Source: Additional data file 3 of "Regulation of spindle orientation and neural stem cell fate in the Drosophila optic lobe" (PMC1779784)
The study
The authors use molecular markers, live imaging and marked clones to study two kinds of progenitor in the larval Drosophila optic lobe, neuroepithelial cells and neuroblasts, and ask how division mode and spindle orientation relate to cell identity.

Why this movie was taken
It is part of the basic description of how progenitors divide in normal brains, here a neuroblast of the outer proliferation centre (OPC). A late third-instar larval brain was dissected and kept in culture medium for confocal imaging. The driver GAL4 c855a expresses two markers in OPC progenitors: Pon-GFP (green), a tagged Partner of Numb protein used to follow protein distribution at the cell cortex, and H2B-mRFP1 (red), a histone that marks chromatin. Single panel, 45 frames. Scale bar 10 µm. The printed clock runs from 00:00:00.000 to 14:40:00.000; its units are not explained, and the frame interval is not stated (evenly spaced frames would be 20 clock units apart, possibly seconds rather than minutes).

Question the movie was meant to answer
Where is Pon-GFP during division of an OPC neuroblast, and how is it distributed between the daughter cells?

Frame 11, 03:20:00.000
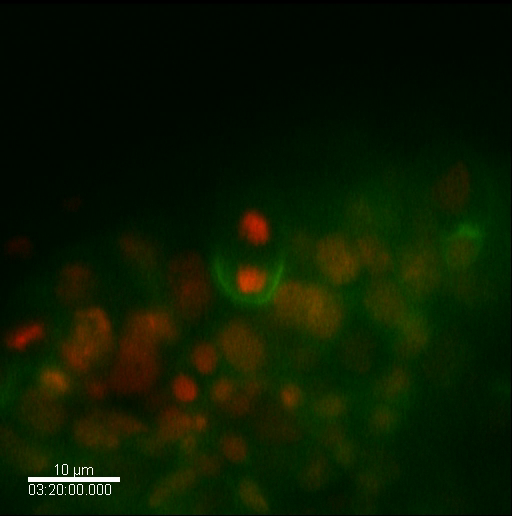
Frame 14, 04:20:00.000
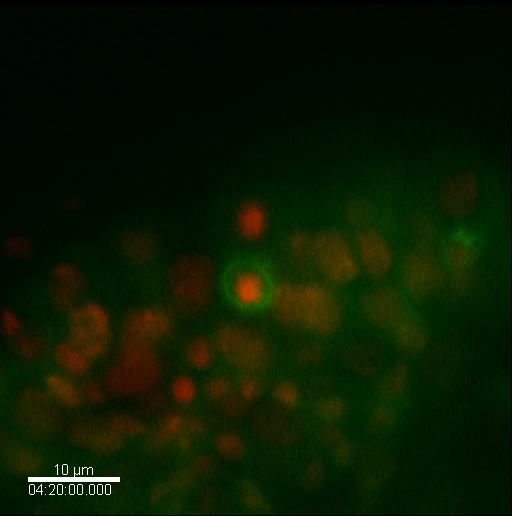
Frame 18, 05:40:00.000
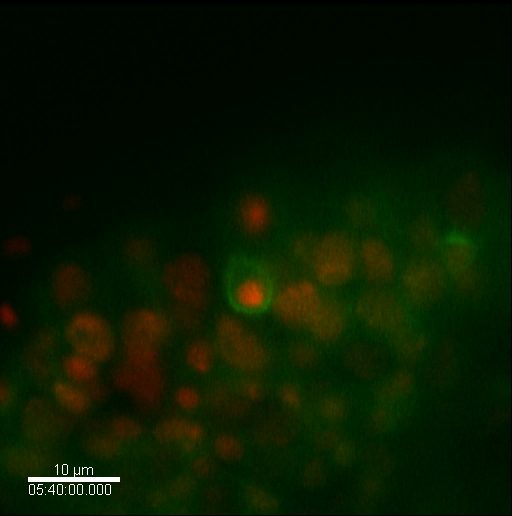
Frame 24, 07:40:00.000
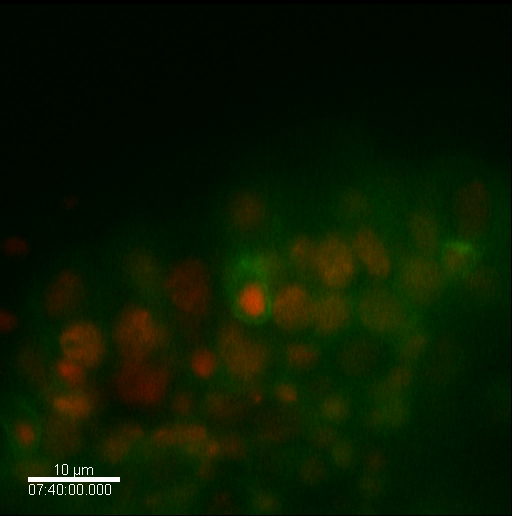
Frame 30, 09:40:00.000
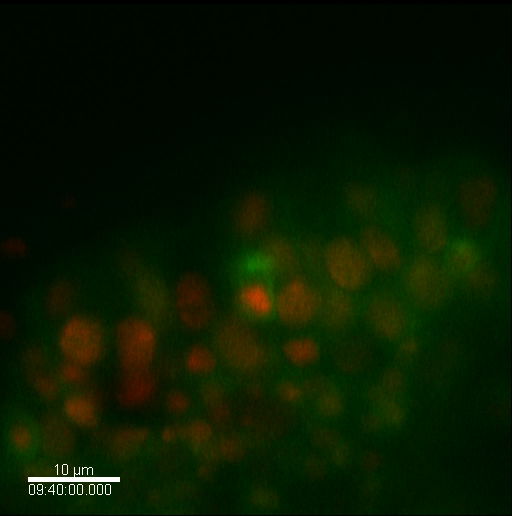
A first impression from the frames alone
The Pon-ringed small cell may be the inner daughter of the edge mitotic cell, giving a second asymmetric division. Seen: the edge cell's plate (frame 11) lies roughly parallel to the brain surface with a slight tilt, and it parts by frame 14. The inner chromatin mass dims while the outer stays visible at the edge. By frames 21-24 a compact nucleus with a faint Pon-GFP ring lies deeper, roughly 10-11 µm from the outer mass and close to the expected perpendicular to the plate. The main neuroblast's daughter nuclei reach almost 10 µm, and its Pon ring is seen roughly 2-5 clock hours (probably minutes) after anaphase onset. The edge ring appears about 2.5-4 after chromatin parting. Inference: these may be sisters, so the missing metaphase crescent would be an out-of-plane or cropped crescent. This weakens the earlier reading of a division without Pon asymmetry and the statement that the ring cell's mother is not seen. The link is not continuous, because the inner mass nearly disappears in between.

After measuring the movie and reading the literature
Pon-ringed cell is probably not the edge daughter
In one film of a fly larval brain, a small cell ringed with a fate protein was proposed to be the daughter of a cell dividing at the picture's edge, but it slides in from outside the picture while signal remains where the real daughter was, so the proposed second unequal division is not supported.

The test that would settle this, following both chromatin masses through an uncropped z-stack, cannot be run on this single cropped plane. What follows concerns one edge division and one ringed cell.

The edge division is real. A tilted plate at frames 9-12 opens at frame 13 and parts by 14, the masses separating from 1.7 to 5.8 µm by frame 17. The inner mass dims while the outer stays bright. A compact nucleus with a faint Pon ring is clear at frames 21-25 (views 3, 4, 7).

The proposed link between them is not supported. Tracked backwards, the ringed nucleus does not lead to the fading inner mass. It leads to the left border, where red rises from 10-13 to 54 over frames 15-18, and it then moves right and down at mostly 0.7-1.4 µm per frame. In frames 16-19 a signal remains at the inner daughter's site, and the best in-plane path between the two falls to near background. Joining them needs a step of at least 4.3 µm in one frame; the main GMC never steps more than 0.67 µm. Outer-to-ring distance grows to about 13 µm, where the main sisters plateau near 10 µm. A green band was already at that border in frame 1.

Controls cut both ways. In 3 of 3 divisions followed, one per movie, the basal Pon crescent becomes the ring (views 23, 24, 29), while the edge cell's inner site shows flat green. But inner chromatin also dims for some frames in the other two movies (views 23, 24), so fading alone does not argue against a sister. A space-time connectivity test was weak: 16.0 towards the ring, 22.5 towards the dim nucleus at the inner site, at least 80 for the main cell. That dim nucleus may itself be a neighbour.

Inferred and untested: that the ringed cell is a GMC, and that its mother lies left of the crop. An out-of-plane, out-of-crop detour by the true daughter is improbable but not excluded.

No crescent is visible in the edge cell's plane, whereas the same measurement finds the main cell's. The edge cell is dim, tilted and cropped, and a yellow nucleus could mask a weak crescent, so nothing follows about symmetry.

The paper already reports Pon-GFP passing to the smaller GMC (n = 37 neuroblasts; Fig. 3), and cultured larval neuroblasts do the same with mCherry-Pon (PMC3832664). Even if true, the claim would add one ordinary example.

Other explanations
1. Sister hypothesis (about 6%). For: outer-to-ring distance near 10 µm at frame 21, roughly inward direction, inner mass fades, and inner chromatin is also briefly lost in the two other movies (views 23, 24). Against: border entry, coexisting signal, step of at least 4.3 µm, separation growing to about 13 µm. Survives only if the inner daughter left the plane and the crop and re-entered within one or two frames.

2. Ringed cell is an unrelated cell, but an older one carried in by culture or focus drift (contained within the 85%). For: a dim neighbour shifted 2.8, 2.2 µm right and down over frames 16-25; the others moved 0.6-2.1 µm in mixed directions. Against: ringed nucleus moved at least 6.5 µm.

3. Undecidable from these pixels (the remaining 9%).

Separate question, whether the edge cell has a Pon crescent: none is seen in the plane (1 cell). The main cell has a sharp cortical peak, up to 77 over 38; the edge cell has only a broad bump at 60° coinciding with a yellow nucleus at (55,380), which could hide a weak crescent. The border green band, about 6 µm from the plate and 50° off its normal, is unlikely to be this cell's crescent but is not excluded. No symmetry claim follows.

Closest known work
Nearest: PMC1779784 (opened): OPC neuroblasts give Pon-GFP to the basal GMC. The finding, if true, would add one more example; nothing is left as new.

PMC3832664 (opened): cultured larval neuroblasts and INPs put mCherry-Pon in the basal daughter, with 4D lineage tracking. Same segregation; differs in cell type and in having the tracking that this movie lacks.

PMC6176933 (opened): embryonic optic neuroblasts divide asymmetrically. Same division mode, different stage.

PMC5821850 (not opened; abstract): Numb-Pon basal crescent; mechanism only.

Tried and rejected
- Phase-correlation drift: inconsistent between channels as nuclei enter and leave; not used. Individual neighbours tracked instead.
- Automatic tracking of the inner mass past about frame 16: signal becomes a broad C-shaped dim nucleus; identity not claimed.
- Space-time connectivity: clear for the main cell, too weak to settle the edge pair.
- Check for a pre-existing dim nucleus beside the plate: red at (44-54, 318-345) is 10-23 in frames 5-19, so a neighbour there before division is possible; not decisive.
- Green profile along the plate normal: ran into a yellow nucleus; replaced by a polar profile. Both found the main cell's crescent.
- My earlier statement that the inner chromatin stays continuously visible in all three control divisions: withdrawn. Only the Pon crescent-to-ring sequence is 3 of 3.

